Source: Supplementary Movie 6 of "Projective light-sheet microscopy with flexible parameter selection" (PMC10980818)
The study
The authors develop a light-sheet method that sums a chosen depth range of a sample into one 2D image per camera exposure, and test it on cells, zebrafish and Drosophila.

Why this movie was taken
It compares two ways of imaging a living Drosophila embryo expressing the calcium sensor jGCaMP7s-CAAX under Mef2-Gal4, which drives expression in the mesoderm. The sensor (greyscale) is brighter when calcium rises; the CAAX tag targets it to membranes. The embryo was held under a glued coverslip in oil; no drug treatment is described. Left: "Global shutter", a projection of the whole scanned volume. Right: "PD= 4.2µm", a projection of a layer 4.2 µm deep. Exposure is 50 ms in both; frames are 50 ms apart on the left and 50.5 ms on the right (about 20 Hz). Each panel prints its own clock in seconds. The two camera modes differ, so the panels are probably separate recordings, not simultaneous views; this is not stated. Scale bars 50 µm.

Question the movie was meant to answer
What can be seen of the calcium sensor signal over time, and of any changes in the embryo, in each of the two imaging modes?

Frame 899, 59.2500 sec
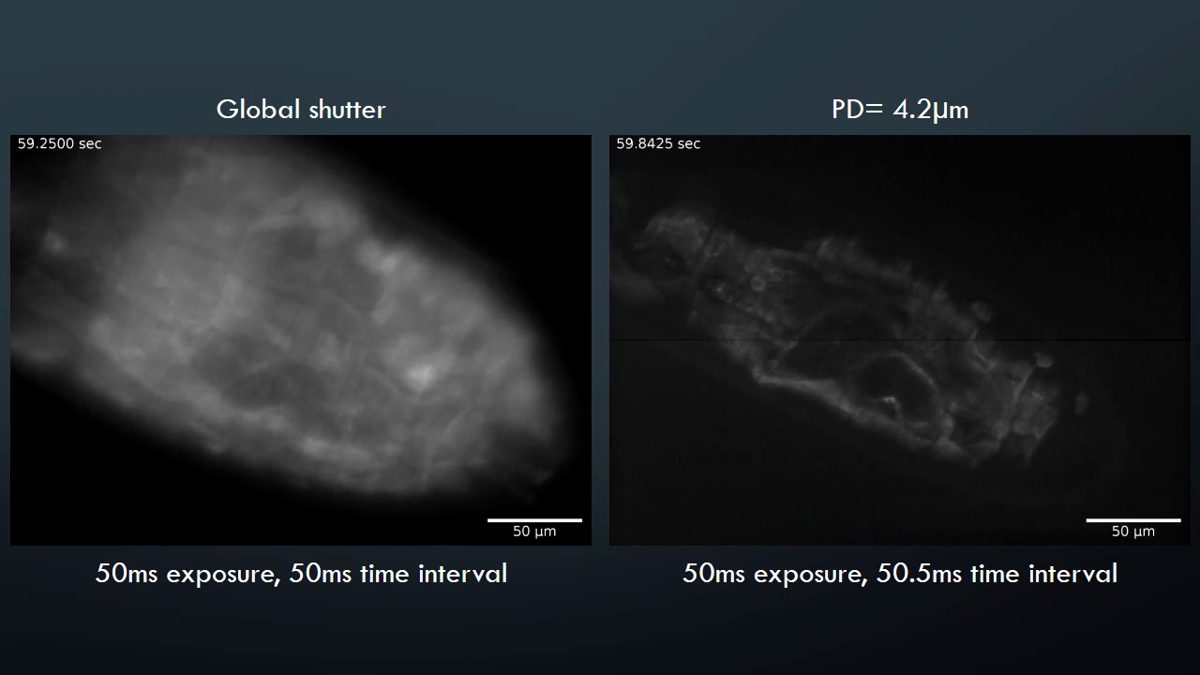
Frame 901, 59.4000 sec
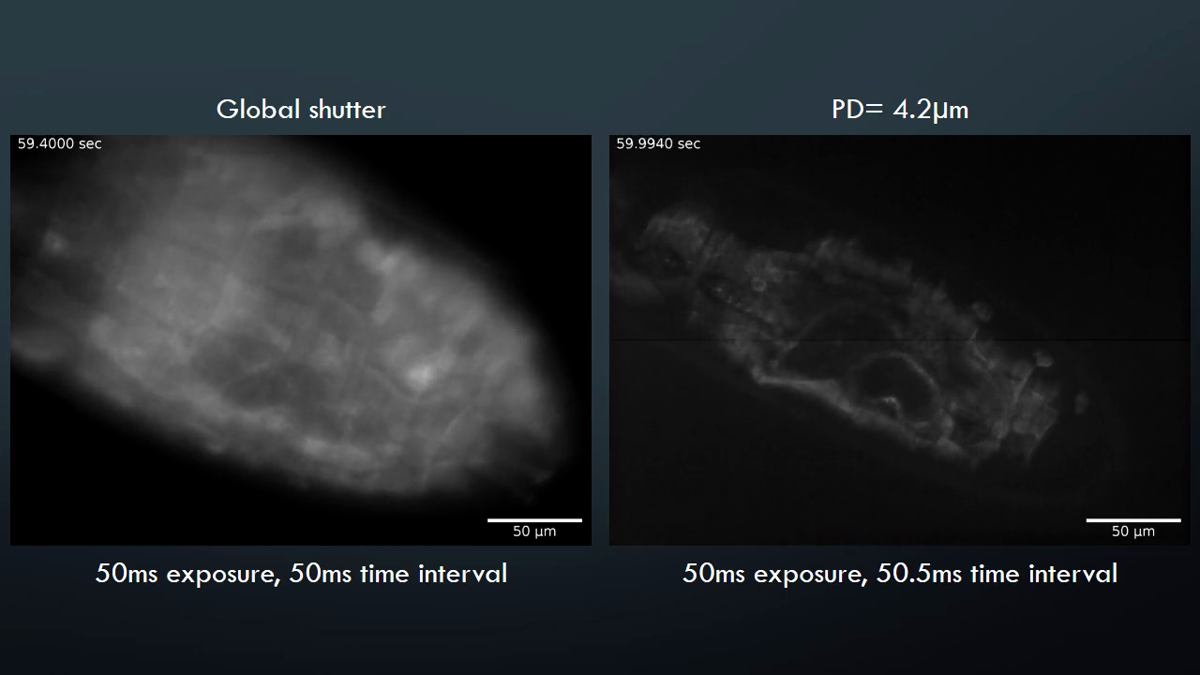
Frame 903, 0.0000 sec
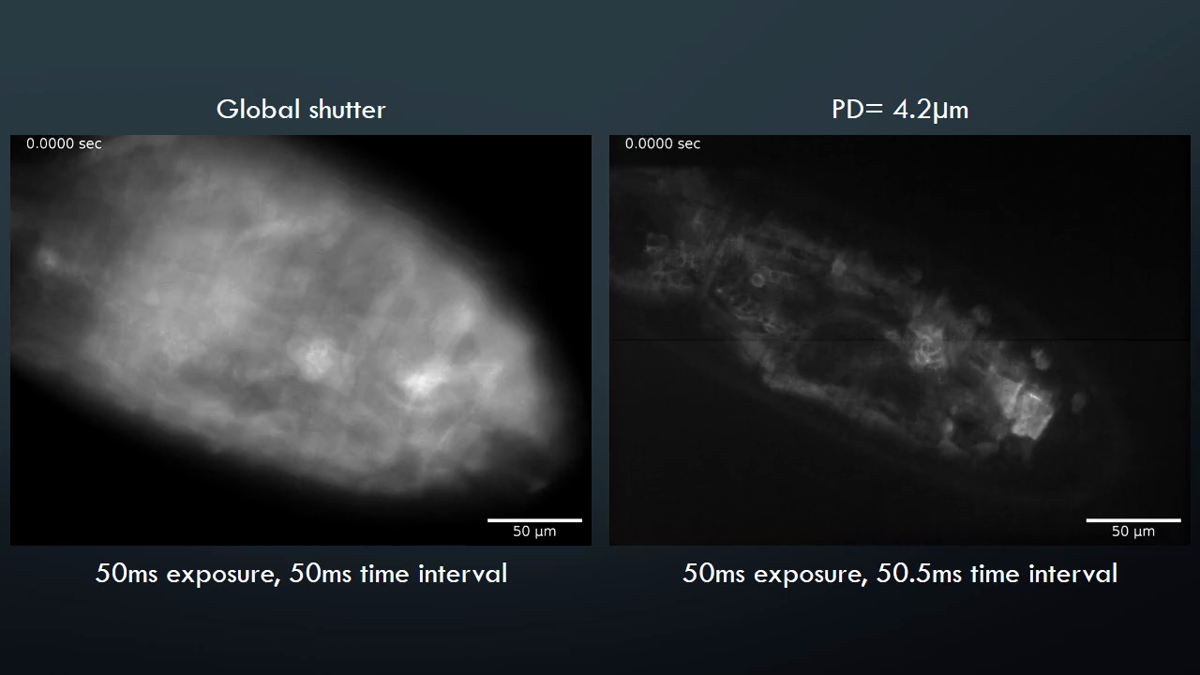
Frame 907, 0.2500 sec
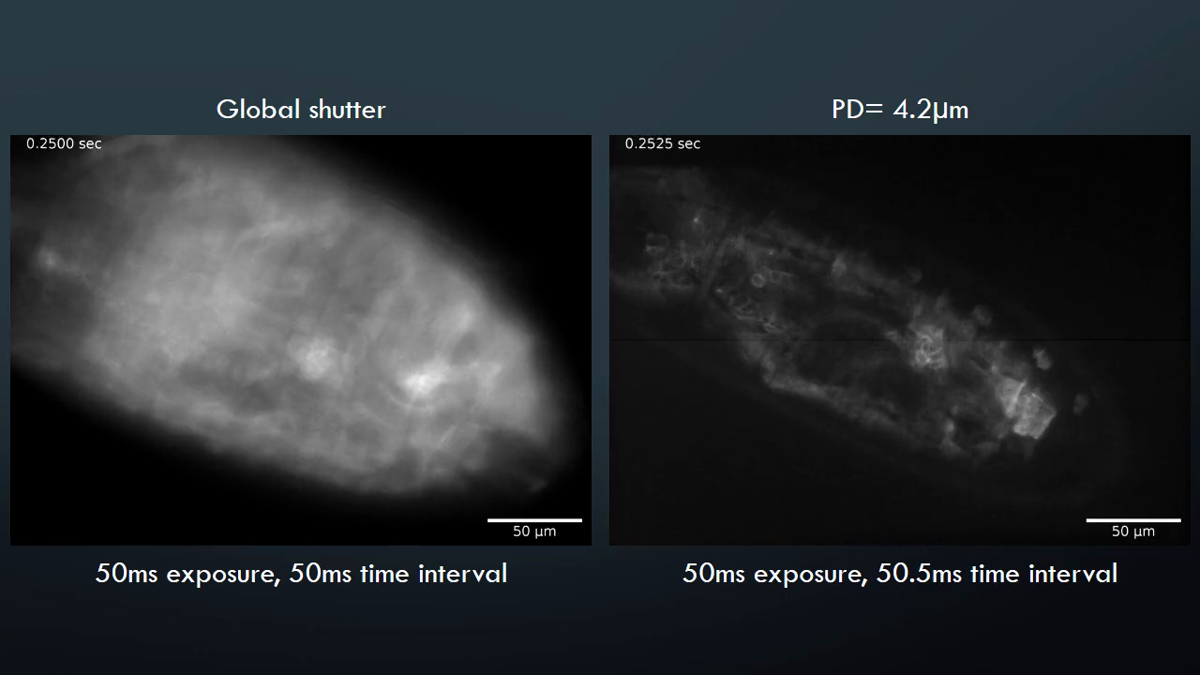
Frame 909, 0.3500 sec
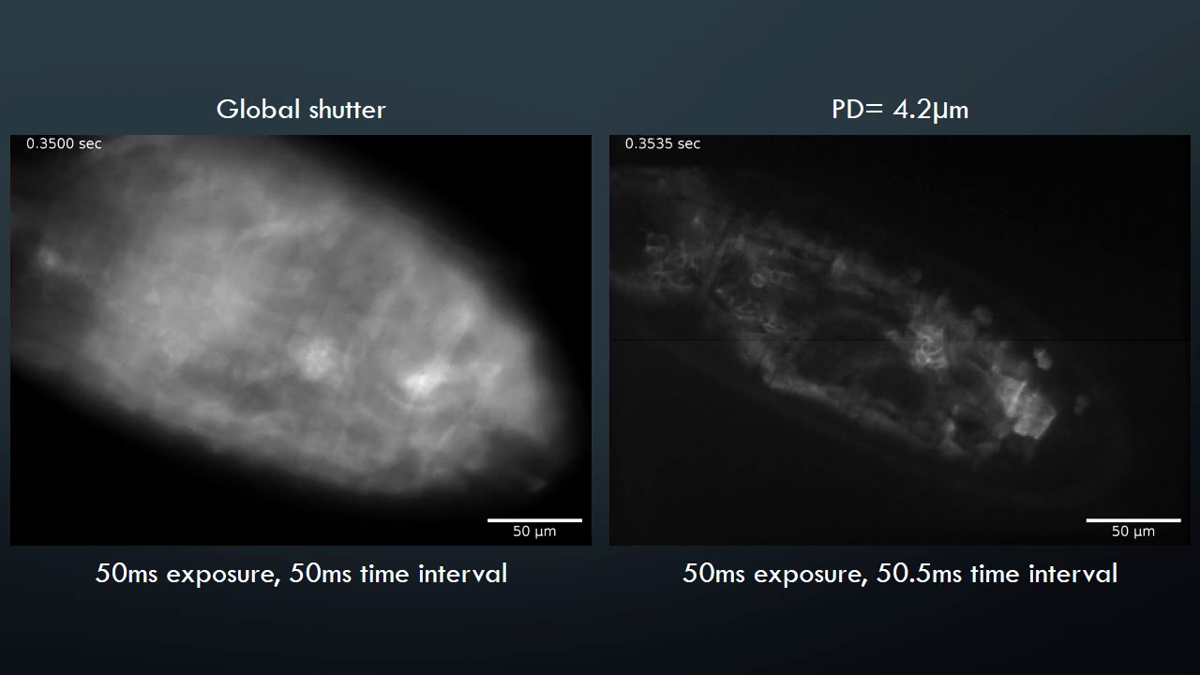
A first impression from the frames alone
Probable gut loop rim lights up in sequence and one side folds inward to a bright tip. Seen: the dark interior is present earlier with little rim. From about 56.5 s the rim brightens, first toward the tapered end and then farther round, and a sharp bright infolding forms opposite by 58.8 s and remains at the end. The nearby body wall is largely quiet. Inference: a calcium rise may be travelling in circular visceral muscle, with local constriction at the infolding. Calcium pulses trigger gut contraction in other embryos (PMC9275821). A slight depth change could also bring the rim into the layer.

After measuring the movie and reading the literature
Calcium waves squeeze a gut loop before hatching
In living fly embryos a calcium-sensor signal sweeps along a gut loop at roughly 7 to 17 micrometres per second while the wall is drawn inward, and in two recordings of what looks like the same loop, one event each, it runs in opposite directions.

What could not be tested comes first. No movie carries an inert membrane marker or a gut-muscle marker, so calcium as the cause of contraction is inferred. Timing does not settle it: in Movie 6 brightening led inward movement at three of six sites and lagged slightly at the other three.

What is seen is clear. In the last four seconds of Movie 6, one dark-centred loop near the tapered end lights up along its rim, first at the lower right and then progressively up both sides, at 10-14 µm/s. The wall moves inward 4-7 µm at six of six sites, lumen area falls by about a fifth, and the end that contracted first reopens. The rim was faint but traceable before. Two corrections: the infold was already present as a dim shelf, and the brightening never reaches the left wall before the film ends; 29 of 40 angles light, two of them out of order.

A thin layer raises the worry that tissue simply moved into view. Signal summed across the wall rises about two- to threefold, and Movie 7 answers the worry better. It films three depths in what looks like the same embryo and ends with a similar event: the -5 µm rim lights in order, while at 0 µm a band of stripes lying across the tube appears at one end and lengthens along it. Adjacent tissue and the neighbouring loop stay level, and the wall moves in and back out. Stripes across a tube, with a mesoderm driver, are most simply circular visceral muscle. In Movie 5, another embryo, a loop rim also brightens, spreading across the loop in about two seconds without strict order. That is three events in apparently two embryos.

Direction is the unexpected part, and the weakest. One event starts on the tapered-end side (Movie 6) and one runs toward it (Movie 7). If the loop is the same, waves can enter from either end. Loop positions match by eye, but automatic registration was inconclusive.

The paper's passages and its calcium figure concern other muscles; no supplementary figure of this embryo was found. The nearest known result is localised calcium pulses triggering constriction at forming midgut folds (PMC9275821). Two-way calcium waves are known in fed zebrafish gut. What remains is a fast, measured travelling front in the fly embryo and a possible reversal.

Also open: gut segment, recurrence, membrane crowding, and light as trigger, since both timed events fall at 55-59 s. A red inert membrane marker with a gut-muscle driver, filmed for ten minutes at two light levels, would decide these.

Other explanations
1. Depth change bringing the rim into the layer (about 6% as sole cause). For: 4.2 µm layer, moving animal, no inert marker; the Movie 7 lumen box changes as walls cross it. Against: wall-integrated signal rises about 2-3 fold; earlier body movements shift the loop without lighting the upper-right rim; planes 5 µm apart brighten together with an advancing edge.
2. Membrane crowding: contraction packs the CAAX sensor without calcium (about 4% alone; likely a partial contributor). For: movement led brightening at 3 of 6 sites. Against: en face rise is large (0.7 to 3-fold along the line, background offset assumed) with little visible areal shrinkage; shrinkage was not measured.
3. Body-wall contraction squeezing the gut passively (about 2%). Against: the wall beside the loop dims during the event; the body-wall event near frame 751 deforms the loop without lighting its upper-right rim.
4. Splice or display artefact: excluded, no jump at frames 831-901.
5. Light as trigger: 2 of 2 sixty-second recordings show the event at about 55-59 s. Compatible with the main reading and not excluded.

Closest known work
PMC9275821 (opened in passages) is nearest: GCaMP6s under Mef2-Gal4 in the Drosophila embryonic midgut, seconds-scale calcium pulses triggering muscle contraction. Differs: pulses localised near forming folds at stages 15-16, three snapshots 9 s apart every 90 s; the passages read report no travelling front, speed or reversal. Left as new: an ordered front measured at up to 20 Hz along a loop, moving with the wall, and possibly either direction.
PMC8821699 (opened in passages): zebrafish larval gut calcium waves, descending and ascending; other species, fed animals.
PMC2933646 (opened by keyword): Drosophila larval midgut peristalsis set by DH31 cells; no embryo or calcium-wave passage matched.
PMC11458798 (abstract only): calcium waves in embryonic mouse gut muscle.
PMC5319669 (abstract only): embryonic chick gut contraction waves.
PMC4244571 (abstract only): Drosophila larval hindgut contraction.

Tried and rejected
First rim kymograph collapsed into the lumen after frame 861; replaced. Fixed-box long traces mix in a bright cell cluster and body-wall events, and the 0 µm box in Movie 7 has earlier peaks (98 at frame 61, about 80 near 120) as high as the wave (96), so recurrence could not be counted. Infold forming anew: rejected. Calcium consistently leading movement: rejected (3 of 6). Automatic proof of same embryo: failed. Lumen areas at frames 875 and 893 leaked. Movie 7 left-wall readings at frames 160, 177, 178 and several infold readings are edge failures. Movie 5 front speed: not claimed, order too irregular. Drosophila gut-calcium searches gave nothing closer than PMC9275821.

